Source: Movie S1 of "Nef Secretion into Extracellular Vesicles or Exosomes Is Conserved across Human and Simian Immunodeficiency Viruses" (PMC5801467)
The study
The authors ask whether the Nef protein of HIV and SIV is found in extracellular vesicles (EVs), the small membrane vesicles that cells release. They use cultured human cells, infected macaque cells and plasma from SIV-infected macaques.

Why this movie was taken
It is part of the physical characterisation of the EV preparations. Human embryonic kidney (HEK-293) cells were mock transfected, as the control for cells given GFP or HIV Nef-GFP. Culture supernatant was cleared by centrifugation, passed through a 0.22 µm filter, and EVs were precipitated with PEG 8000, then diluted in PBS and filmed in a ZetaView nanoparticle tracking instrument (Particle Metrix). No cells are in view: this is a single greyscale panel of particles in liquid, seen as bright spots on a dark field. The instrument counts tracked particles to give concentration and uses their Brownian motion to calculate diameter. The file has 450 frames of 640 by 480 pixels; frame interval and scale are not given.

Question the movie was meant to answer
How many particles are in the EV preparation from mock-transfected cells, and how do they move, as a measure of their size?

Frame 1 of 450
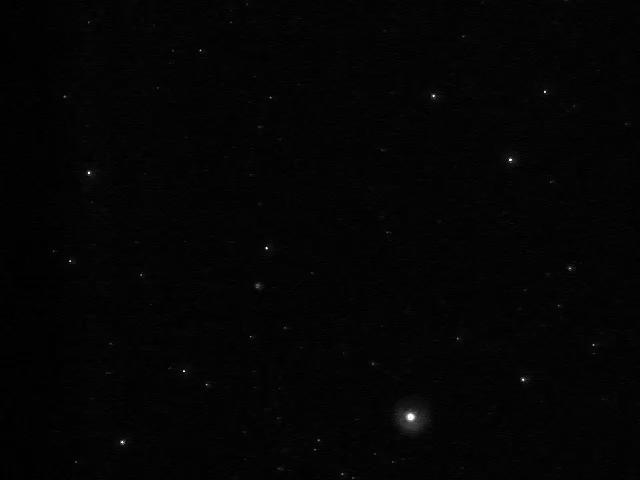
HEK-293 cells shed membrane vesicles even without a viral protein: exosomes form inside multivesicular bodies and leave when these fuse with the plasma membrane, while microvesicles bud directly from the cell surface. This sample holds what mock-transfected cells released, and so sets the baseline against which the GFP and Nef-GFP preparations can be compared. The vesicles are no longer attached to cells and have no motor of their own; water molecules buffet them, and smaller particles diffuse faster, which lets the instrument calculate a hydrodynamic diameter from their tracks.

At the start the suspension is dilute and mixed: a few dozen separate particles are clearly visible, most of them faint points, with several brighter ones and a single intense particle with a halo. Contrast here is most likely scattered light, which rises very steeply with size, so the faint majority are probably small vesicles, though depth of focus also affects brightness. The intense particle is probably a cluster of vesicles or co-precipitated protein; because the supernatant passed a 0.22 µm filter first, PEG could have assembled it afterwards. Scatter cannot separate EVs from protein aggregates or lipoproteins, and one frame says nothing yet about motion.

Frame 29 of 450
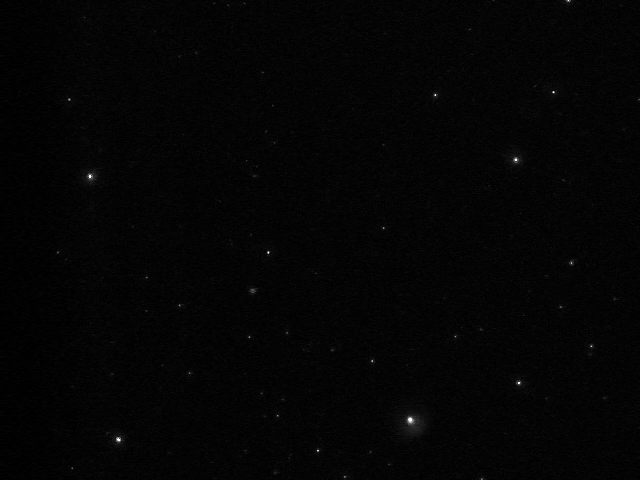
The vesicles and any co-precipitated particles are diffusing passively. Over these 28 frames neighbouring particles shift a short way in differing directions, with no shared heading large enough to tell from zero, so the motion can be read mainly as Brownian; a slow flow could still be hidden over so short a span. Most of the brighter particles can still be followed near where they began. The intense one has barely moved, as expected if it has a large hydrodynamic diameter, though one net displacement is too little to size it.

That particle and another bright one brighten and dim repeatedly without wandering far. Irregular clusters tumbling in the beam could scatter this way, which would fit the aggregate suggested earlier, but small moves through the focal depth could do the same. Brightness in any one frame is therefore a poor guide to size here. Several faint particles fade or appear, probably by diffusing out of or into the observed layer. The visible population stays similarly sparse, with no clear sign of clumping or breakup.

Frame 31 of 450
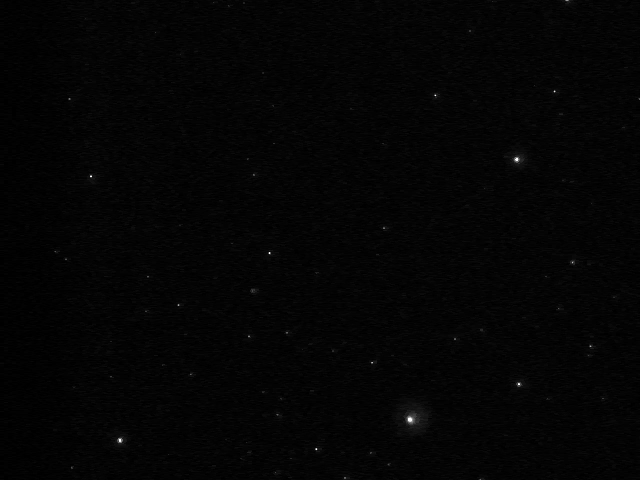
The preparation itself has not changed: the same sparse set of vesicles and co-precipitated particles keeps jostling in place, with small, uncoordinated steps and no sign of joining or breaking apart.

The intense particle scatters far more light for a single frame and then falls back, while its centre hardly moves. Its neighbours do not flare with it; one bright particle dims as another brightens, so a change in the laser or exposure is unlikely. Diffusion is equal in all directions, so a particle making such small sideways steps is unlikely to jump deep through the focal layer and back this quickly. This tilts the earlier choice toward tumbling: probably an irregular cluster, of vesicles or protein, briefly turned to an angle that sends more light to the camera. The flare is therefore not growth, and size still has to come from the tracks.

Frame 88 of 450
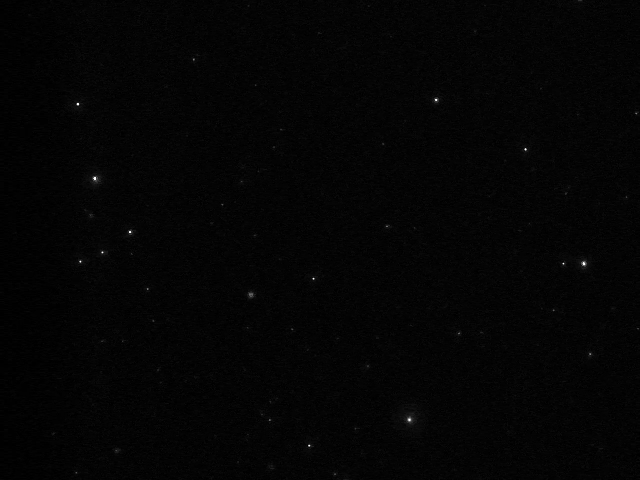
The vesicles and co-precipitated particles have exchanged with the surrounding liquid: diffusion carries them in depth too, so the observed layer keeps swapping members. Two new particles have become visible near the left edge, while one bright particle in the lower right faded gradually over these 57 frames and can no longer be found. Such particles give the instrument only short tracks, and the smallest are probably lost soonest.

The particles that remain visible still step in differing directions, but about three quarters end nearer the lower edge, by roughly 0.7% of the field's height on average. A slow shared drift therefore lies under the Brownian motion, too weak to see over a few frames. A faint particle came into view beside a bright one at the right, and the gap between them widened. That is probably a near pass, though a split cannot be excluded.

The intense particle swings from very bright to nearly lost and partly back, almost without moving. Tumbling remains likely, but so small a displacement also makes me wonder whether it is loosely held at a surface, which would mislead sizing.

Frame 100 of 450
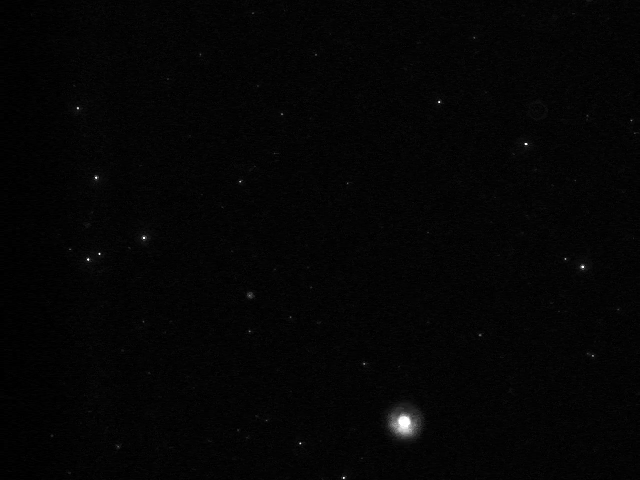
The vesicles keep diffusing, but they seem to have done much of it in one unrecorded stretch. Between frames 90 and 92 several well-separated particles shift by more than their usual steps, in opposing directions, while some faint ones vanish and others appear. Bulk flow or a stage shift would move them together, so probably recording time is missing there; any track linked across it would overestimate diffusion and underestimate size. On either side the steps are small again, as expected for Brownian motion.

The intense particle brightens, holds for a few frames, dims sharply by frame 98, then flares far more strongly at 100, while its neighbours do not. A tumbling cluster still fits best, and the broad disc is detector glare, not growth. Its centre creeps a short way in one direction, which argues against firm attachment. By contrast, a blurred grey spot near the centre hardly moves, even across the gap, so it may be stuck to the cell wall.

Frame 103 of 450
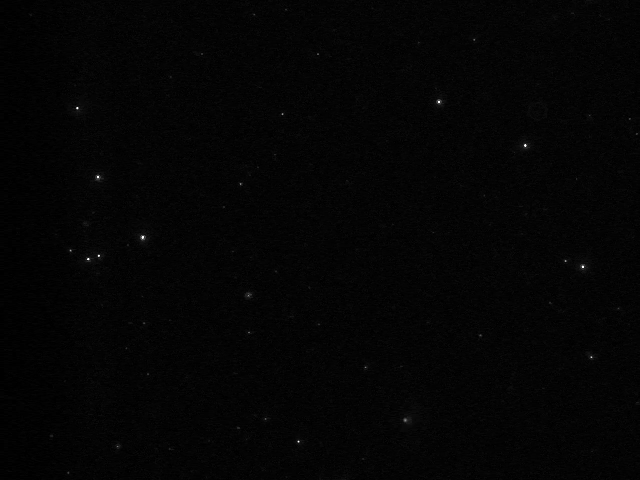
The large cluster is reorienting almost as fast as the camera samples it. The intense particle glares, drops to a small core, glares again and then nearly vanishes in successive frames, with its centre barely displaced and no matching change in its neighbours. Moving in and out of the focal layer would need two deep reversals in three frames, so the earlier tumbling explanation is strengthened. A large, irregular scatterer sends light out in narrow lobes, so even a modest Brownian rotation could swing one on or off the detector. Rapid rotation also argues against a firmly stuck particle, although a loose tether remains possible.

The other vesicles and co-precipitated particles keep taking small, independent steps. One bright particle disappears at the lower edge, probably by diffusing out of view. The blurred grey spot shifts slightly and its pattern changes, so my suggestion that it is stuck to the wall is weaker: it may be a slow particle out of focus.

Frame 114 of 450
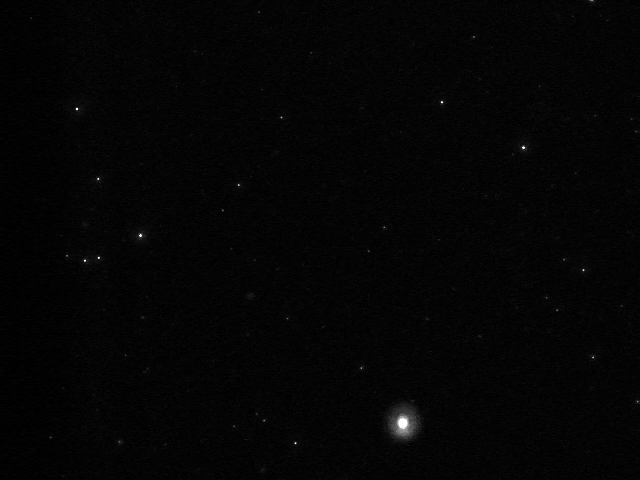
The large cluster keeps reorienting about as fast as the camera samples it. It stays dim until frame 105, brightens within one frame at 106 and remains bright to 110, then drops to a small core at 111, recovers at 112, drops again at 113 and glares most strongly at 114. Its centre shifts only a little and the other particles do not brighten with it. Rotational Brownian motion is random, so single-frame flips and longer holds can come from the same tumbling cluster. Its glow is often lopsided around the core, which also fits a turning scatterer. Three reversals in the last four frames, almost in place, would be hard to produce by moving in depth.

The smaller vesicles and co-precipitated particles still step independently: two close neighbours at the left separate slightly. The net shift toward the lower edge over these few frames is too small to separate from random steps, so the interval neither supports nor weakens the slow drift seen by frame 88. If it persists, drift left uncorrected would make sizes read low.

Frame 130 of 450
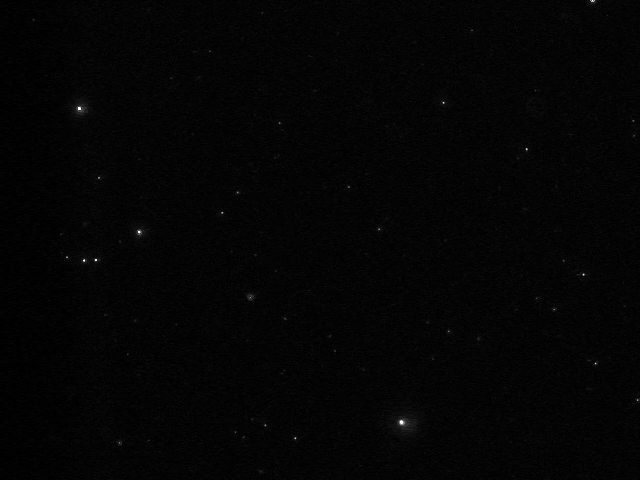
The vesicles and co-precipitated particles keep exchanging through depth, and one seems to be drifting into the observed layer. The blurred grey spot near the centre is barely detectable at frame 117, then strengthens and shows a compact core within a faint ring by 130, with little sideways movement. A slow, probably large particle approaching focus would look like this, which further weakens the idea that it is stuck to the cell wall. Meanwhile a faint particle above the large cluster fades almost away, and another becomes visible above centre.

The large cluster weakens to 119, flares from 120, most strongly at 125, glares again at 129 and falls within one frame at 130, its centre nearly fixed; this adds nothing new beyond continued tumbling.

Other particles move in mixed directions, several of the fainter ones furthest, as expected if they are smaller. About two thirds nevertheless end closer to the lower edge, so the slow shared drift continues beneath the random steps.

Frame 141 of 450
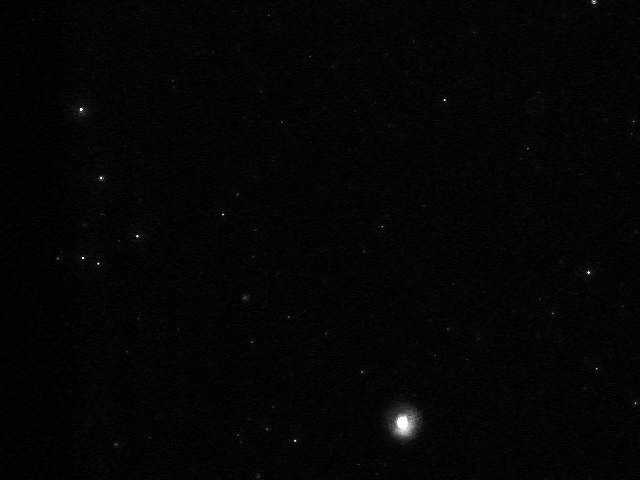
The vesicles and co-precipitated particles keep diffusing independently, and a trio near the left edge shows this well. The faintest moves outward furthest, the middle one barely shifts and the third heads the opposite way, so the two brighter members, already separating at frame 114, are now further apart. Flow would carry such close neighbours together; the longer step of the faint one fits a smaller particle, though one example is weak evidence.

The blurred grey spot does not keep sharpening: it fades by frame 134, recovers only partly and moves sideways. The approach into focus I described at 130 was therefore at most temporary, while its movement further argues against firm attachment.

Exchange through depth probably continues, as a particle above the trio brightens, one at the upper right fades and a faint one appears above the large cluster. That cluster flares at 132, dims, recovers, dims at 139 and glares again at 141, nearly in place, consistent with continued tumbling.

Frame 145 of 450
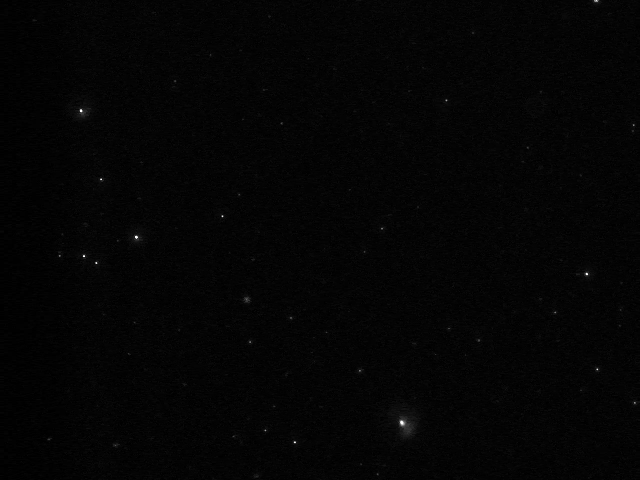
The large cluster goes on tumbling, and some smaller vesicles or co-precipitated particles now flicker in the same independent way. The cluster falls from its glare to a small core in one frame, partly recovers at 143 and fades again by 145, leaving a lopsided glow around a nearly fixed centre. Meanwhile a bright particle near the left edge dims sharply and partly recovers, its neighbour closer to the trio brightens, and one at the upper right weakens. Because these changes are not shared, laser fluctuation is unlikely. Some of these particles may be irregular too, although a compact, round vesicle crossing the focal layer could fade in the same way.

The trio's two brighter members, which had been separating, are now slightly closer. A random walk allows such reversals, so their earlier parting need not mean steady flow or repulsion. The other particles still take small steps in mixed directions, and the blurred grey spot shifts only slightly.

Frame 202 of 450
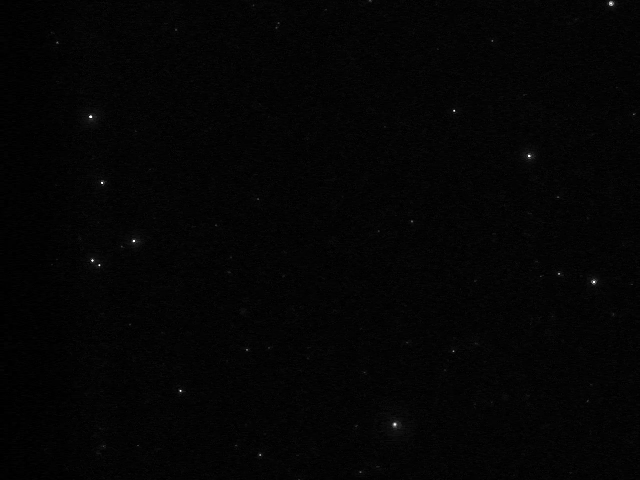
The vesicles and co-precipitated particles keep exchanging through depth. The upper-right particle that had dimmed by 145 brightens sharply between 166 and 172 and stays bright, with little sideways movement, so it probably returned to focus. Another enters view at the lower left by 164, and the blurred grey spot weakens by 180 and is nearly gone at 181.

Many of the abrupt changes fall exactly between frames 180 and 181. There the large cluster and the particle at the upper left also take larger steps, in opposite directions, and other faint particles are replaced. Recording time is probably missing again, as between 90 and 91: the pattern changes about as much as in 20 ordinary frames. The long-lived particles remain, so the same place was filmed again. The large cluster otherwise brightens and dims as before.

One of the trio's brighter members fades to a faint spot by 164, and from 181 a bright particle sits closer to its partner. They stay separate through 202, so this shows proximity, not aggregation, and the identity is uncertain.

About 80% of the particles that can be followed end nearer the lower edge, and higher ones shift rightward while lower ones do not. The slow drift is now clear over these longer spans, and its sideways part differs across the view, as in a sheared flow.

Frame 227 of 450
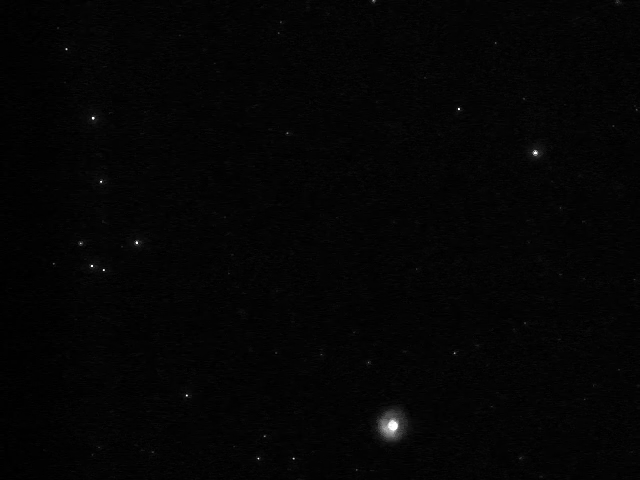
The vesicles and co-precipitated particles keep trading places between the observed layer and the liquid around it. The bright particle at the right edge weakens by 215 and is lost by 223. This gradual fade, with little sideways movement, suggests it diffused out of focus. Meanwhile a faint particle becomes visible beside the left-hand group at 215 and stays.

The close pair in that group wanders nearer, then parts to a wider gap than at 202. At least this pair, then, was passing rather than sticking together.

Two bright particles at the upper right move slightly away from the lower edge, but about two thirds of the particles move toward it. Those high in the view also shift rightward together while those low down hardly do. Individual random steps are as large as the drift, so exceptions are expected; the slow, sheared flow seems to continue.

The large cluster glares at 206 and 210, stays mostly dimmer through 223 apart from a flare at 216, then glares repeatedly from 224 to 228 with a drop at 226, nearly in place, consistent with continued tumbling.

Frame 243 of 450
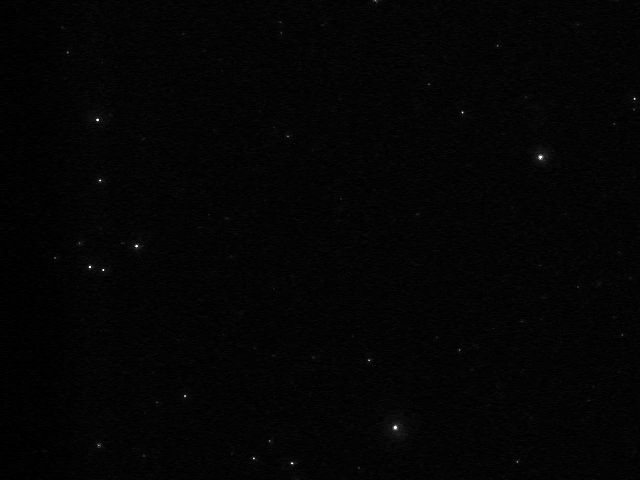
A smaller vesicle or cluster keeps flickering much as the large cluster does. The particle on the left above the trio's former position, which had already dimmed sharply by 145, fades at frame 230, brightens at 232, fades at 235 and returns by 238, with almost no sideways movement. The large cluster does the reverse at first, falling from its glare to a small core by 232, then glaring at 240 and dropping again by 243. Opposite timing rules out a shared change in illumination, so this particle is probably irregular and tumbling too, though depth changes could contribute.

Exchange with the surrounding liquid continues: one particle becomes clear at the right edge by 238, and a blurred one near the lower left strengthens.

The two upper-right particles reverse their earlier direction, moving together toward the right and lower edge, while most lower-left particles move left and slightly down. Neighbours moving alike, and opposite sideways motion at top and bottom, fit a slow sheared flow added to diffusion; random steps still set each particle's path. The close pair keeps nearly the same gap, without touching.

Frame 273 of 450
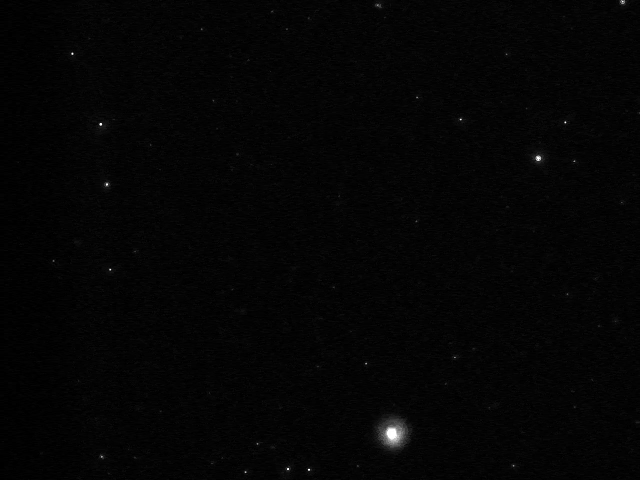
The vesicles and co-precipitated particles seem to have made another long unrecorded stretch of diffusion. Through frame 270 they step gently and the close pair on the left stays separate, but at 271 the pair is replaced by one particle of ordinary brightness, the right-edge particle is gone and others have appeared at the upper right. So many separate exchanges in one frame step, about as much change as in 30 ordinary frames, point to missing time, not fusion. With the breaks at 90 to 91 and 180 to 181, the spacing is 90 frames, so the movie is joined from equal segments, and tracks should not be linked across the joins.

Nearly all the traceable particles end closer to the lower edge, much of it across this jump, as expected if the slow drift ran on while nothing was recorded. Sideways steps still differ.

The large cluster glares most strongly at 246, is bright at 263, weakens at 268 and glares again at 273; the flickering particle on the left does the opposite at 263 and 268, fitting independent tumbling.

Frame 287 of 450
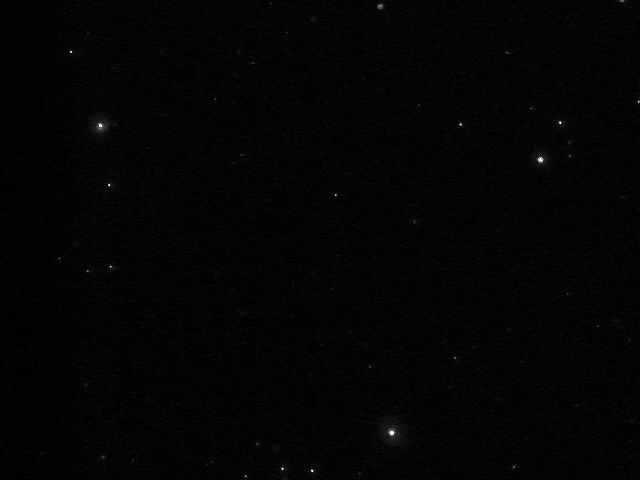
The vesicles and co-precipitated particles are back to small, independent diffusive steps. A close pair at the lower edge moves apart in opposite directions, while a faint particle that becomes visible on the left by frame 278 stays beside its neighbour without joining it. Directions are mixed, with about two thirds of the particles moving toward the lower edge and others slightly away from it. The average shift is too small to be sure of over so few frames, but it is what the slow drift would give, so this stretch does not argue against it.

Exchange through depth continues. A particle near the centre strengthens almost in place, while a blurred one to its lower left is clearest at 280 and nearly gone by 287.

The large cluster falls to a small core by 278, glares at 285 and shrinks again. On the left, one particle gains a halo by 287 as the one below it fades. These unshared changes fit independent tumbling, although depth could explain the slower ones.

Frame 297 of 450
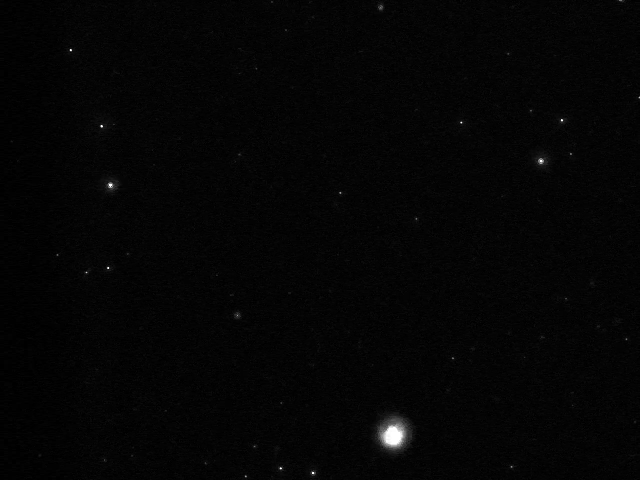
The vesicles and co-precipitated particles show two kinds of brightness change here, which probably reflect different motions. The large cluster changes up to threefold between frames, with a brief peak at 291, then far outshines this at 297 with little displacement, as expected if continued tumbling turns a strongly scattering side to the camera. In contrast, a blurred particle left of centre strengthens gradually from 290 and shows a small core in a faint ring by 297, almost in place, so it is probably diffusing into focus. It lies where I described one nearly gone at 287, so that particle may only have moved out of focus and returned. It may even be the blurred grey spot that faded at 181, since a faint smudge persisted near that place.

On the left, the upper flickering particle dims at 289, recovers at 292 and fades again, while the one below brightens at 295, dips for one frame and is bright again at 297. Both are bright at 295, so their opposite changes at 287 were probably coincidence, not linkage.

Other particles still take small steps in mixed directions; ten frames are too few for the slow drift to show.

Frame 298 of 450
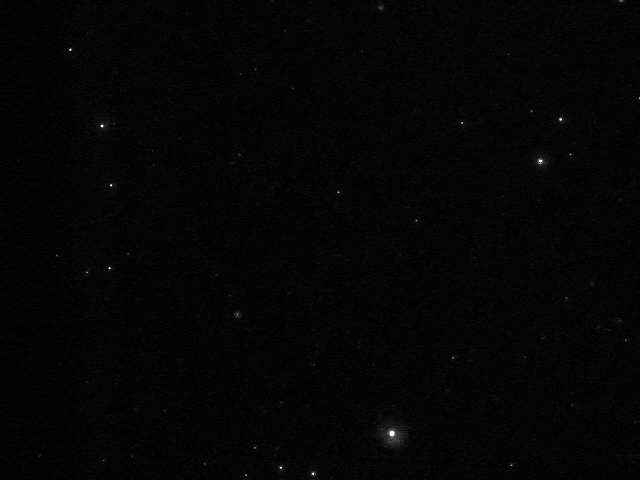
The large cluster turns its strongly scattering side away within a single frame: its glare collapses to a small core while neighbouring particles keep their brightness. This is another fast swing that fits tumbling better than a sudden move in depth. The core appears slightly off the centre of the previous glare, but a saturated, lopsided glare is a poor guide to position. Part of this apparent step may therefore be optical rather than diffusive, and could make the cluster seem more mobile and so smaller than it is.

On the left, the lower flickering particle loses its halo as the upper one brightens slightly. With both bright at 295, this is still probably coincidence. The blurred particle left of centre stays in place without sharpening, so its approach to focus has at least paused.

Other vesicles and co-precipitated particles take tiny, mixed steps, with no clear joining or breakup.

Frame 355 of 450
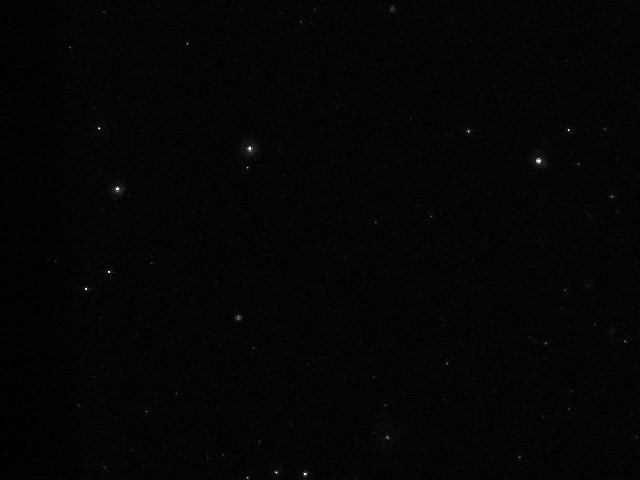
The vesicles and co-precipitated particles diffuse through this interval without the wholesale replacement seen after frames 90, 180 and 270, which fits joined segments of 90 frames. A particle above left of centre, only a faint smudge at 298, sharpens by 327 and gains brightness and a halo through 355, creeping only slightly. This steady rise suggests a fairly large particle diffusing into focus. Conversely, the uppermost particle on the left fades from 327, and one near the centre is lost after 317.

The large cluster weakens to a small core by 317, flares moderately at 327 and 336, then is almost lost by 355. Tumbling still explains such reversals, but its average scatter from 301 is less than half that of the preceding 30 frames, so a slower move away from best focus is probably added.

Three fainter particles at the upper right shift similarly, rightward and toward the lower edge, as the slow flow there would carry them; the brighter one among them hardly moves, probably because its own random steps happened to cancel the flow. Particles low in the view shift leftward on average, so the flow is sheared. The blurred particle left of centre regains a core by 317 but stays ringed, so it probably lingers just out of focus.

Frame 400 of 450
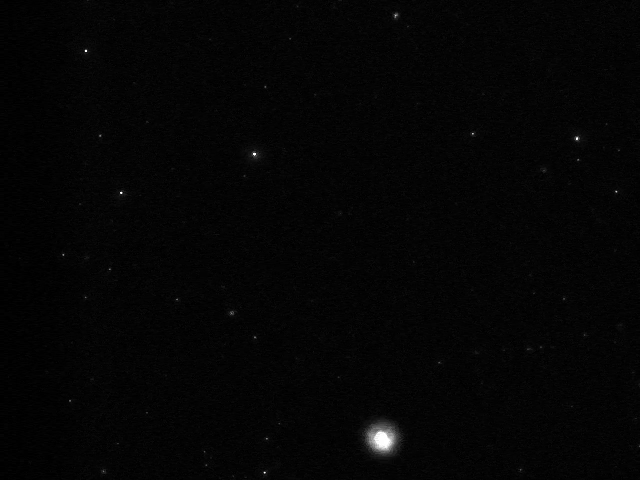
The large cluster goes on tumbling. Nearly lost at 355 and still dim at 361, it regains brightness at 362 and glares by 365, drops at 366 and 377, stays moderate or dim to 393, then glares at 400, with little displacement. Such quick changes fit tumbling; its higher average after the break suggests that it also lies nearer focus than before. The bright upper-right particle behaves differently: bright at 360, it is a blurred spot at 361 and stays that way, so it probably diffused out of focus while nothing was recorded.

The expected join falls between 360 and 361. Across it several vesicles or co-precipitated particles shift toward the lower edge, those high in the view also rightward and those low down leftward, as slow flow during unrecorded time would carry them, although most bright particles remain traceable. Afterwards their frame-to-frame moves are small and mixed, while particles low in the view still creep leftward.

One of a pair at the lower edge leaves by diffusing across it between 377 and 385, and two at the left dim as a new one appears. Exchange therefore continues sideways and probably in depth, without visible aggregation.

